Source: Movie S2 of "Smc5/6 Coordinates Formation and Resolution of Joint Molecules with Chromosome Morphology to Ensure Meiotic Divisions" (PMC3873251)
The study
The authors deplete subunits of Smc5/6, a ring-like chromosome complex related to cohesin and condensin, specifically in meiosis of budding yeast (SK1 strains), and test its part in meiotic recombination and chromosome behaviour.

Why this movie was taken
It belongs to a set comparing wild type with cells depleted of Smc5 or of another subunit, Nse4. This one shows the smc5 strain (Y3627), in which SMC5 is driven by the CLB2 promoter, which is strongly repressed in meiosis. It is one of two smc5 movies. Histone H2B-mCherry (DNA) is magenta; Tub1-GFP (tubulin, spindle) is green; the frames have a white background inside a black border. Single panel, maximum projection of 6-7 planes 1 µm apart. Cells spent 6-8 h in sporulation medium before imaging at 30°C. The methods give images every 5 min for 90 min, every 20 min for 80 min, then every 45 min for 90 min; no clock or scale bar is visible in the frames supplied, and each image appears to be repeated over several frames.

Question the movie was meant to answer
How do the DNA and the spindle behave over the period of the meiotic divisions in a cell depleted of Smc5?

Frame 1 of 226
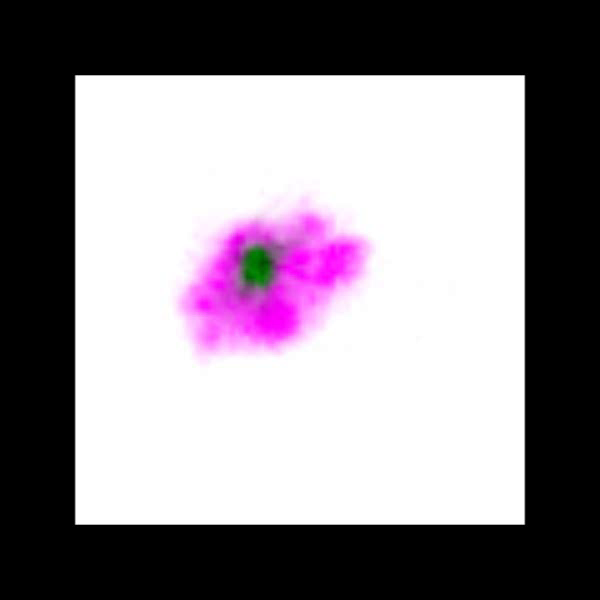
This diploid yeast cell is still before the first meiotic division, with one undivided nucleus and no elongated spindle. Tub1-GFP is gathered in one compact, slightly oval focus, with faint extensions that are probably microtubules, so the spindle pole bodies (the yeast centrosomes, embedded in the nuclear envelope) are either still side by side or have only just separated. H2B-mCherry forms a single broad, lobed mass around and beside this focus, as expected of chromosomes in late prophase I or at entry into prometaphase; a projection cannot separate those stages.

Normally, Spo11 breaks are repaired by recombination, and crossovers plus cohesin hold homologs together. The meiosis I spindle then bi-orients the pairs, separase cleaves arm cohesin, and homologs part as the spindle elongates. Two meiosis II spindles later separate sister chromatids, giving four nuclei.

Smc5/6 is known from other work to help resolve or prevent joint molecules, the DNA links between recombining chromosomes. With SMC5 repressed in meiosis, such links could persist and resist the spindle. The test is whether the DNA divides when the spindle elongates, and whether the spindle cycle continues if it does not. Nothing in this frame yet shows a defect.

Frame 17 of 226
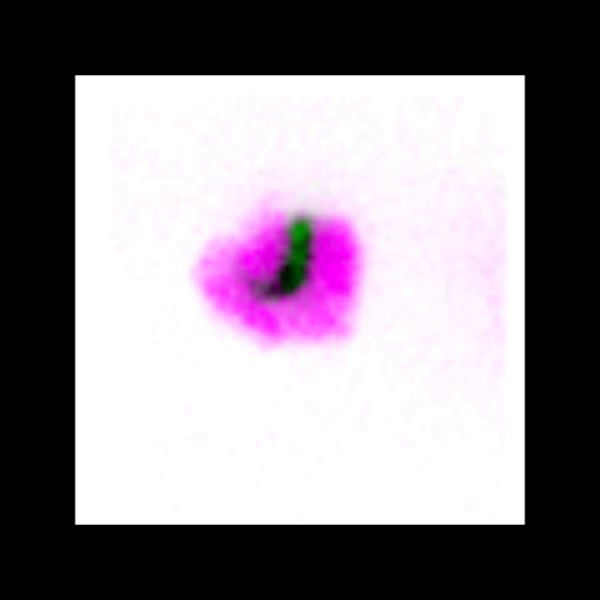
The cell has built a short bipolar spindle and probably entered prometaphase or metaphase I: Tub1-GFP has changed from a compact focus into a bar about half as long as the DNA mass is wide. The spindle pole bodies have presumably separated, pushed apart by kinesin-5 motors (Cin8 and Kip1) sliding antiparallel microtubules. A fainter tail bends away from the bar's inner end, probably cytoplasmic microtubules from that pole, though a tilted or bent spindle could look similar in projection.

H2B-mCherry still forms one mass, now more rounded and surrounding most of the spindle. That is expected before anaphase I, when cohesin and crossovers still hold homologs together, so it is not yet evidence of unresolved joint molecules.

In yeast, spindle assembly requires Ndt80-driven exit from pachytene and rising Clb-Cdk activity. If this is the meiosis I spindle, Smc5 depletion has not blocked that step in this cell.

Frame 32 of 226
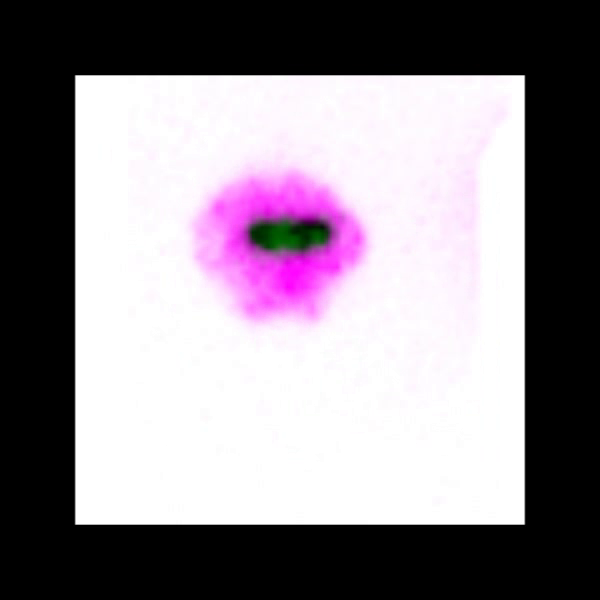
The cell now holds what looks like a metaphase I spindle. Tub1-GFP forms a straight, thicker bar inside the H2B-mCherry mass, but it is only slightly longer than before, so the spindle has matured without entering anaphase. The thickening probably reflects more kinetochore and overlapping interpolar microtubules, with kinesin-5's outward push balanced by the tension of linked homologs. Bi-orientation itself cannot be seen without a kinetochore marker.

The spindle axis has swung by roughly a quarter turn, and the bent tail is gone. Short spindles often swivel, with cytoplasmic microtubules pulling or pushing on the poles, and a transient cytoplasmic microtubule would explain the tail, though a bent spindle that straightened still could.

The DNA remains one rounded mass extending well beyond both poles. Budding yeast chromosomes do not form a tight metaphase plate, so this is still expected. Unresolved joint molecules would be tested only when the spindle elongates.

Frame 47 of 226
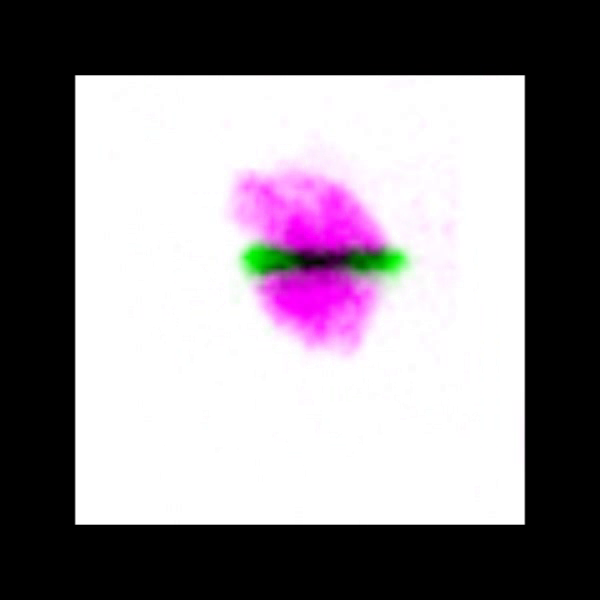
The cell appears to have entered anaphase I, but its chromosomes have not followed the spindle poles. The spindle has roughly doubled in length, and Tub1-GFP is now strong towards the two poles and weaker in a thin middle. This fits kinetochore microtubules near the poles and a few interpolar microtubules sliding apart between them. A previously tilted spindle could exaggerate the lengthening, but not easily explain the new thin midzone.

H2B-mCherry remains one mass straddling the spindle middle, narrower along the spindle axis and extended across it, while both poles now project past the DNA. Segregating homologs would be expected to stretch towards the poles. Persistent joint molecules could be holding them, consistent with Smc5 loss. However, uncleaved cohesin or poor kinetochore attachment would look similar, and this may simply be very early anaphase. If the poles keep separating and the mass still does not divide, the case for physical links strengthens.

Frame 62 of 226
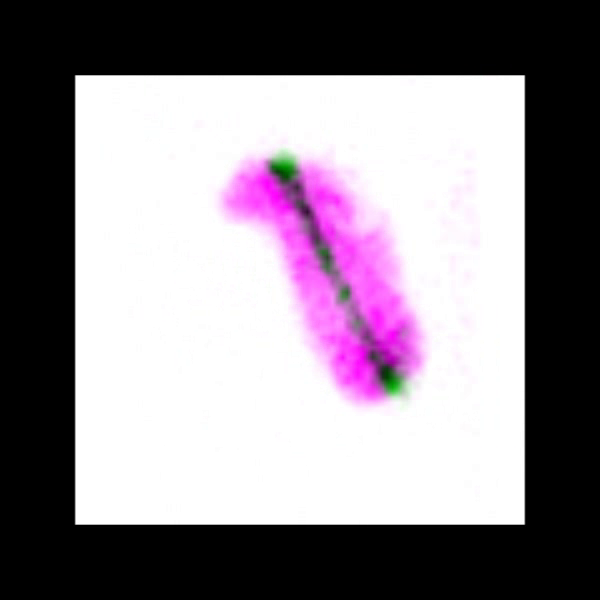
The cell is now clearly in anaphase I. The spindle is about half again as long and reduced to a thin interpolar bundle between two small polar Tub1-GFP foci. Microtubule sliding continues, and the loss of the thick half-spindles suggests that kinetochore microtubules have shortened, drawing kinetochores poleward.

The chromosomes have responded: H2B-mCherry has been drawn out from a mass lying across the spindle into a broad band reaching both poles, somewhat denser near the ends. My earlier statement that the DNA was not following the poles was premature. This stretching makes a general failure of kinetochore attachment less likely.

The DNA still has not split; it fills the whole midzone as a wide band rather than a few thin threads. Many chromosomes could therefore be linked, by joint molecules or uncleaved cohesin, but chromosome arms still trailing in a normal anaphase could also contribute. Whether the middle clears will help distinguish delay from lasting linkage.

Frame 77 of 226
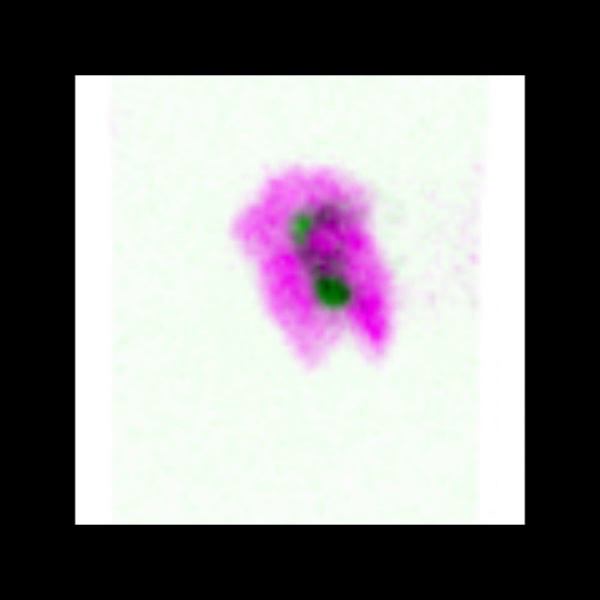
The cell has probably left anaphase I without dividing its DNA. The long interpolar bundle is gone, and Tub1-GFP is now in one large bright focus and one weaker focus, much closer together than the former poles, with only faint tubulin between them. In other work, Cdc14 release and falling Clb-Cdk activity trigger this disassembly, so the spindle cycle appears to have moved on despite unsegregated chromosomes.

The H2B-mCherry band has shortened and broadened into one mass around both foci, with two lobes trailing beyond the brighter one. Once the spindle's outward push was lost, linked, stretched chromatin and the nuclear envelope could have recoiled and drawn the poles together. The middle has not cleared, which favours lasting linkage over late-trailing arms, though it does not separate joint molecules from residual cohesin.

The foci may be spindle poles or forming meiosis II spindles; a spindle seen steeply tilted could also look foreshortened, but less easily explains the lost bundle and unequal foci.

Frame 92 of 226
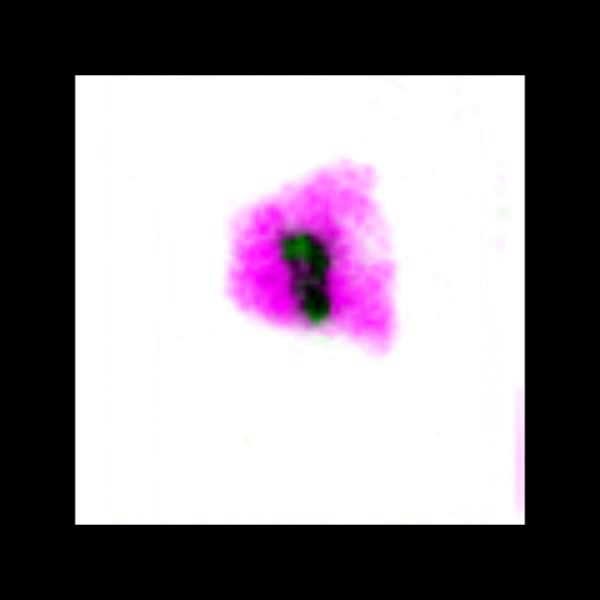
The cell is rebuilding spindle microtubules inside a nucleus whose DNA has not divided, which probably marks entry into meiosis II. The two unequal Tub1-GFP foci have given way to a compact, hooked structure with strong tubulin at both ends and two strands between them. Two short meiosis II spindles lying close together or partly overlapping would look like this, as would one bent or splayed spindle; projection and the lack of a pole marker prevent counting. In normal meiosis, Clb-Cdk activity rises again after anaphase I and the duplicated spindle poles each nucleate a new half-spindle. That cycle does not seem to have waited for the chromosomes to separate.

H2B-mCherry has lost its elongated, two-lobed form and spread into one broad mass around the microtubules. Recoil after anaphase I therefore seems complete, and the former halves lie together. If these are meiosis II spindles, they share linked chromosomes instead of each having its own set. An unusual collapse and reassembly of the meiosis I spindle remains possible.

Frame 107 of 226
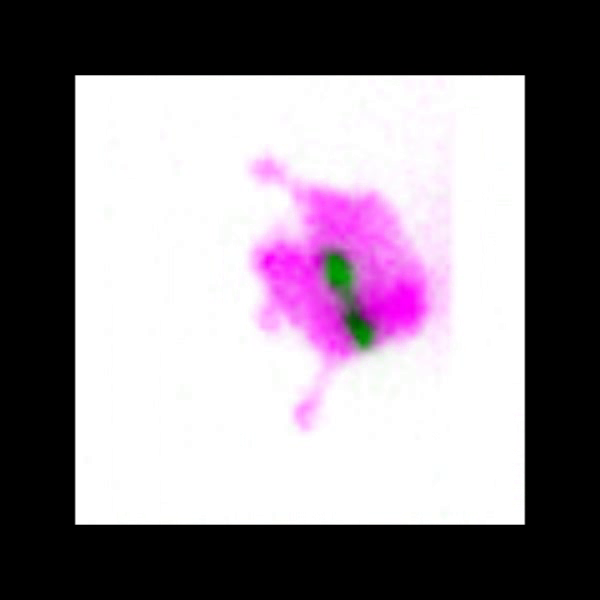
The cell has reorganised its tubulin into two short, dense rods lying almost end to end and joined by a weaker bridge, which still carries roughly two-thirds of the rods' displayed Tub1-GFP; the hook and its two strands are gone. Two short meiosis II spindles would look like this, but so would the half-spindles of one bipolar spindle with a thinner midzone. The overall length has grown by only about a tenth, so this frame does not yet show meiosis II anaphase and does not decide between two spindles and one.

The chromosomes remain one mass, now more irregular, with denser regions on opposite sides of the tubulin rather than at its ends. Two thin H2B-mCherry strands ending in small knobs, plus a smaller bud, have appeared at its edge. No tubulin is visible along them and they do not clearly follow the spindle axis, so direct spindle pulling is a poor explanation. They may be chromosome arms or fragments inside nuclear envelope extensions, perhaps shaped by early spore-membrane growth, but neither membrane is labelled.

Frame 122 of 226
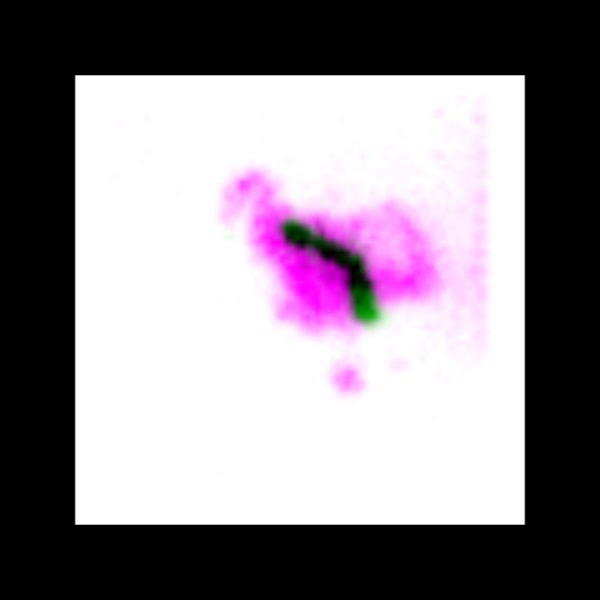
The cell has lengthened its tubulin array by about a quarter from end to end, or two-fifths along its path, and bent it into two straight arms that meet at an obtuse angle of about 140 degrees. Tub1-GFP now fills both arms and the junction where the weaker bridge was. Two meiosis II spindles touching or overlapping end to end in one nucleus explain this well, because each can point its own way. An ordinary anaphase I spindle should have kept or thinned its midzone as it lengthened, so the filling counts somewhat against the two rods having been its half-spindles, although the tubulin display is close to saturation. One buckled spindle, elongating against a nucleus tied together by DNA, remains possible.

The chromosomes are still not sorted to the poles: dense H2B-mCherry lies inside the angle and a paler, partly hollow lobe outside it, still continuous around the tubulin. One knobbed strand has become a thicker, curled projection; the other knob now looks separate, so it may be a broken-off fragment or be tethered by chromatin too thin to detect. Neither knob has tubulin alongside it, so what displaced them remains unclear.

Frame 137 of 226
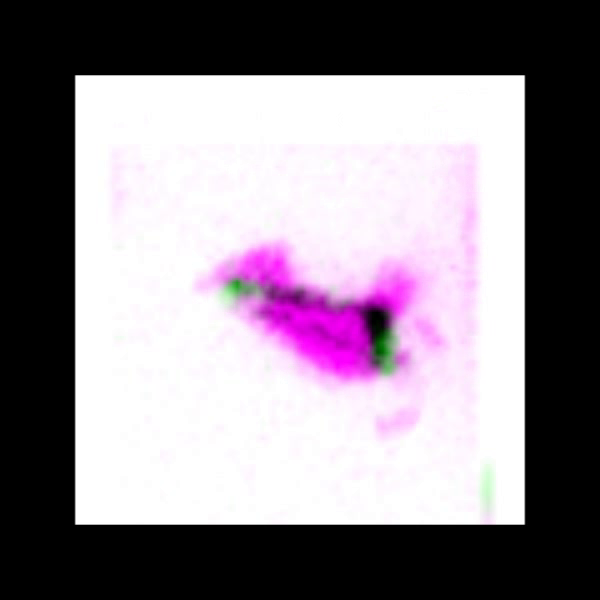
The cell has probably begun anaphase II. One arm of the bent array has about doubled in length and thinned to a patchy strand with a small Tub1-GFP focus at its far end, while the other arm remains a short, dense rod. A second strand, about half as bright, leaves the long arm near its far end and diverges from it through the chromosomes toward the other end of the rod. It could be a second meiosis II spindle that has also elongated, overlapping the first near the far pole, or interpolar microtubules splayed from one bundle. Either way, elongation may not be confined to one spindle. Two spindles fit this array better than one buckled spindle, but poles cannot be counted. The rod may be the bright end of both spindles, a lagging spindle restrained by linked DNA, or a spindle foreshortened by tilt.

The chromosomes are again stretched without dividing: H2B-mCherry now forms a wedge along the elongating strands, with lobes near both ends and dense chromatin continuous between them. Elongation therefore appears to pull on one connected mass. Persistent joint molecules would explain this, but residual cohesin is not excluded. The pale hollow lobe has contracted and the curled projection is no longer distinct, while a faint curved piece lies apart near where the knob was, possibly the same chromatin.

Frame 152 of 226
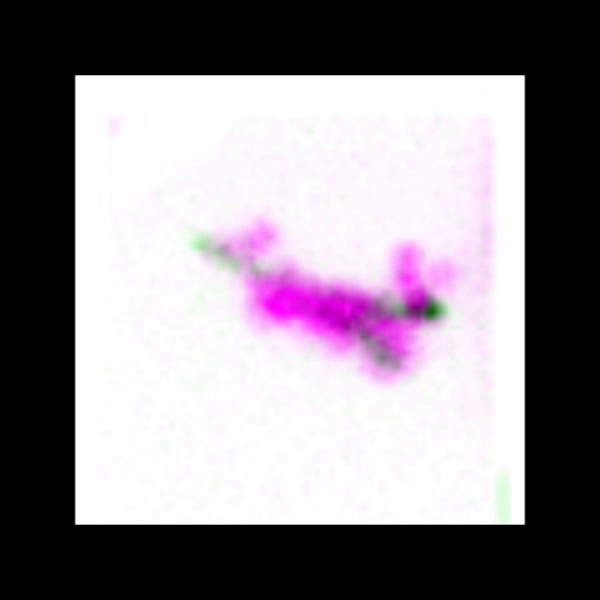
The cell has carried anaphase II further: from the far pole to the brighter end, its tubulin array has grown by almost half. The short, dense Tub1-GFP rod is gone. Tubulin instead runs thinly from a single faint pole through the chromosomes and forks toward two ends, one with a bright focus and one weaker. The two branches probably continue the two diverging strands seen before, with the ends of the former rod now drawn apart. Two overlapping anaphase II spindles would give four poles, so two may lie together at the faint end or one may be hidden in the DNA. A remodelled rod that has swung outward could also make the fork, so the count stays uncertain.

The main H2B-mCherry mass is still continuous. It bulges along the weaker branch, but the far pole has moved well beyond nearly all of it, with only a small, pale lobe nearby. Spindle elongation thus continues without matching segregation, as persistent joint molecules would predict, though residual cohesin or lost attachment at that pole remains possible. Small projections persist near the bright pole, while the separate curved piece is no longer visible and may have rejoined the mass or left the imaged planes.

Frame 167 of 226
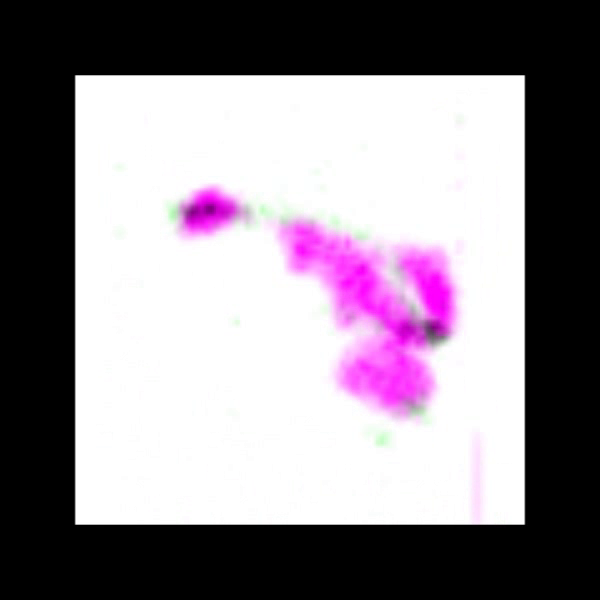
The cell appears to be in late anaphase II, and its DNA has finally been pulled apart, but only partly and unequally. At the far pole, the small pale lobe has given way to a compact H2B-mCherry mass containing tubulin, with about an eighth of the H2B signal rather than the quarter an even four-way split would give. No chromatin is visible across the gap beside it. That pole has therefore gathered some DNA, which argues against the complete loss of attachment I considered earlier. The other chromatin forms a central band, a large rounded lobe with weak tubulin foci at its outer edge, and a dense strip beside the brightest focus. These three still touch or overlap.

A faint, patchy Tub1-GFP strand can still be followed from the far mass, across the gap and around the edge of the trailing chromatin, to the brightest focus. It is curved and about a sixth longer than the longest strand before, so this spindle was still elongating even as its microtubules thinned or dimmed. Disassembly may be starting as Clb-Cdk activity falls, although bleaching or display scaling could exaggerate the weakness. No comparable strand can be followed to the rounded lobe. Much of the DNA still lies between the poles, so the spindle programme probably ran ahead of segregation. Linked chromosomes may have separated late, broken, or been cut by closing spore membranes; these markers cannot tell which.

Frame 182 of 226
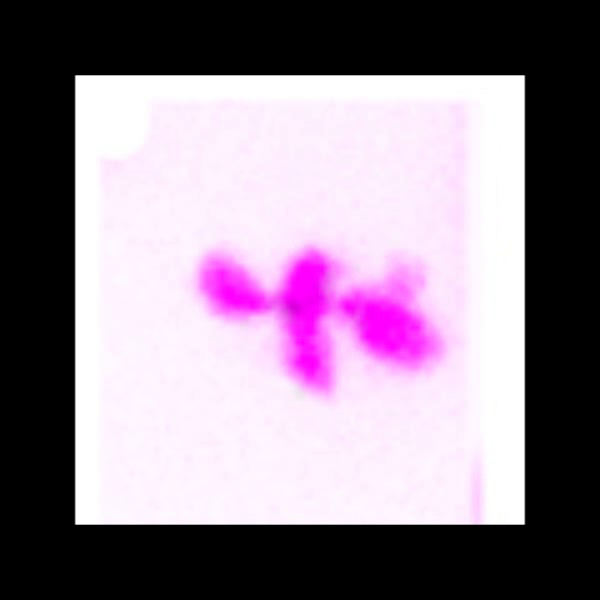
The cell has probably left meiosis II: the long curved spindle is gone, yet its DNA has not resolved into four equal nuclei. Tub1-GFP is reduced to a trace within the central chromatin and fainter hints at the edges, as expected when Clb-Cdk activity falls, although a changed display scale, which also raises the H2B-mCherry background, probably hides weak tubulin. How much time passed since the previous image is unknown, so individual masses cannot be matched confidently to the earlier ones.

H2B-mCherry now forms three main masses of unequal size, holding very roughly a sixth, a third and nearly half of the signal; the largest has a pale side lobe. The central mass is long and constricted, a narrow chromatin neck links it to the smallest, and the tapered end of the largest meets or nearly meets it on the other side. If the linked outer mass is the one I called separate, it was still tethered by chromatin too faint to see, has drawn back against the rest now that the spindle is gone, or merely overlaps in projection.

With no spindle visible to pull, these necks could be persistent DNA links, nuclear envelope constrictions or chromatin pinched by closing spore membranes.

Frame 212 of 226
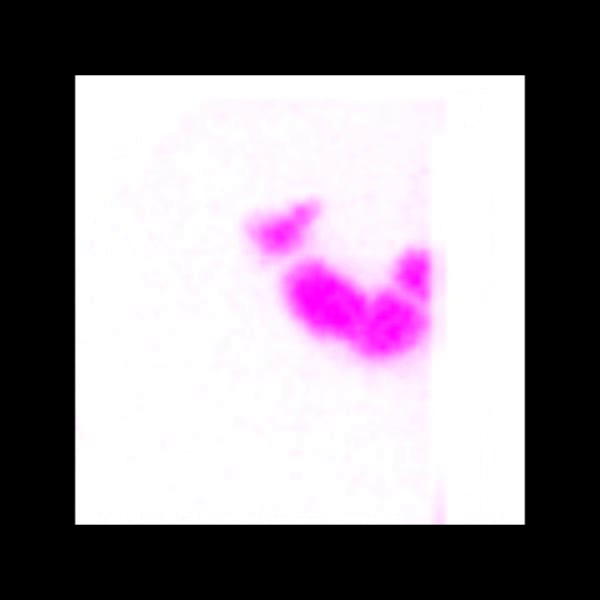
The cell has finished its meiotic spindle cycle without producing four equal nuclei. Its chromatin first crowded together, with the narrow neck and a trace of Tub1-GFP still present. It has since settled into two large, broadly touching H2B-mCherry masses flanked by two smaller ones. One small mass and the side of its large neighbour end abruptly at the edge of the imaged area, so some DNA is probably cut off and their sizes are unreliable. No tubulin is now distinguishable, so any late rearrangement probably reflects recoiling chromatin, nuclear envelope remodelling, spore-membrane growth or rotation of the cell rather than spindle pulling, although bleaching or display scaling could hide weak microtubules.

A thin gap now separates the small, knobbed mass from its large neighbour. If this is the mass previously joined by the neck, its link has resolved, broken, been pinched off or become too thin to see, so that neck was not necessarily permanent. The large pair may still share DNA or merely overlap in projection. Four bodies therefore do not mean four complete genomes: the complete small mass holds only about a seventh of the visible H2B signal, which suggests missegregation, consistent with joint molecules persisting after Smc5 loss but not proof of them.

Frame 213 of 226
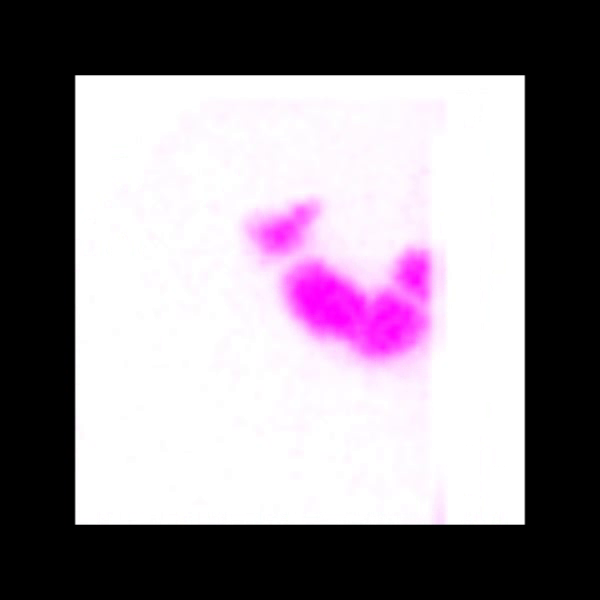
The cell shows no visible change: the four unequal H2B-mCherry masses keep the same shapes, contacts and gap, and no Tub1-GFP has reappeared. Because each acquired image seems to be repeated over several frames, this is most likely the same time point shown again, so it cannot tell us whether the chromatin has settled permanently or whether the two large, touching masses are still linked by DNA.

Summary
In meiosis, two rounds of spindle elongation normally divide the DNA into four nuclei, provided separase cleaves cohesin and recombination links are resolved. This Smc5-depleted cell ran a spindle cycle that its chromosomes did not follow. The movie holds 15 different images, each shown for about 15 frames, and has no clock. The acquisition plan gives about 25 images, so some are missing. The times below assume consecutive images 5 min apart; longer gaps are possible anywhere, particularly at the end.

The cell began with one tubulin focus and one DNA mass (frame 1), then built a short spindle (frames 17-32, about 5-10 min). It entered anaphase I (frames 47-62, about 15-20 min), stretching its DNA into a continuous band. By about 25 min (frame 77) the long spindle had gone and the DNA had recoiled into one mass. Probable meiosis II spindles formed (frames 92-122, about 30-40 min) and elongated (frames 137-167, about 45-55 min). The DNA parted late, incompletely and unequally (frame 167), while a faint spindle strand still ran to the separated mass. Tubulin then faded to a trace (frame 182, about 60 min or later) and disappeared, leaving four unequal masses, two of them cut by the image edge (frames 212-213).

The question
The movie answers the descriptive question fairly clearly for this one cell: the spindle elongates, disassembles and reassembles while the DNA fails to divide in step. Frames 62 and 77 show this best for meiosis I, and frames 137-167 for meiosis II. In anaphase I the H2B signal midway along the DNA is still about three-quarters of its peak; in the wild-type companion movie it falls to a few per cent, and that cell ends with four compact, separate masses. That wild-type spindle was also somewhat longer, so the stages may not match exactly. Two meiosis II spindles are probable but were never counted directly.

The movie answers the question of cause only partly. Stretching between the poles suggests that chromosomes were attached yet physically linked, as persistent joint molecules predict. Uncleaved cohesin would look similar here, but other evidence makes it less likely. In a companion movie of another smc5 cell, most Rec8-GFP disappears as the anaphase I poles separate. In smc6 mutants, Rec8 is removed normally, joint molecules accumulate, and deleting SPO11 abolishes the segregation block, also in Smc5-depleted cells (PMC3820751). The smc5 cells vary: the other H2B movie shows one whose DNA nearly divides in anaphase I. A few cells cannot show how frequent each outcome is.

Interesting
1. The stretched DNA recoiled as the anaphase I spindle disappeared (frames 62-77). In the other smc5 H2B movie, two nearly separated masses also come back together, and in the smc5 Rec8-GFP movie the widely separated poles return to less than a third of their distance; collapse of anaphase spindles is reported in smc6 mutants (PMC3873250). Elastic DNA links, or an undivided nuclear envelope, may pull the halves together. I am fairly sure of the recoil but unsure of its cause. Imaging pole and envelope markers with and without Spo11 would test whether the recoil itself needs recombination.

2. Knobbed chromatin strands projected from the mass without visible tubulin beside them (frame 107), and similar strands appear in the companion nse4 cell. They could be chromosome arms, broken fragments or envelope extensions. The strands are clear; their identity is a guess. Fluorescently tagged chromosome arms and centromeres, with envelope and spore-membrane markers, would distinguish these.

3. The meiosis II array elongated as two unequal strands, one about half as bright, diverging from near one end toward a dense rod (frame 137), and then formed a fork (frame 152). They could be two spindles overlapping near one pole, held by shared DNA, or one splayed bundle. The strands are clear; I am moderately unsure which they are. Three-dimensional imaging of Spc42-marked poles at shorter intervals, in wild-type, smc5 and spo11 smc5 cells, would count the poles and show whether their arrangement depends on recombination.

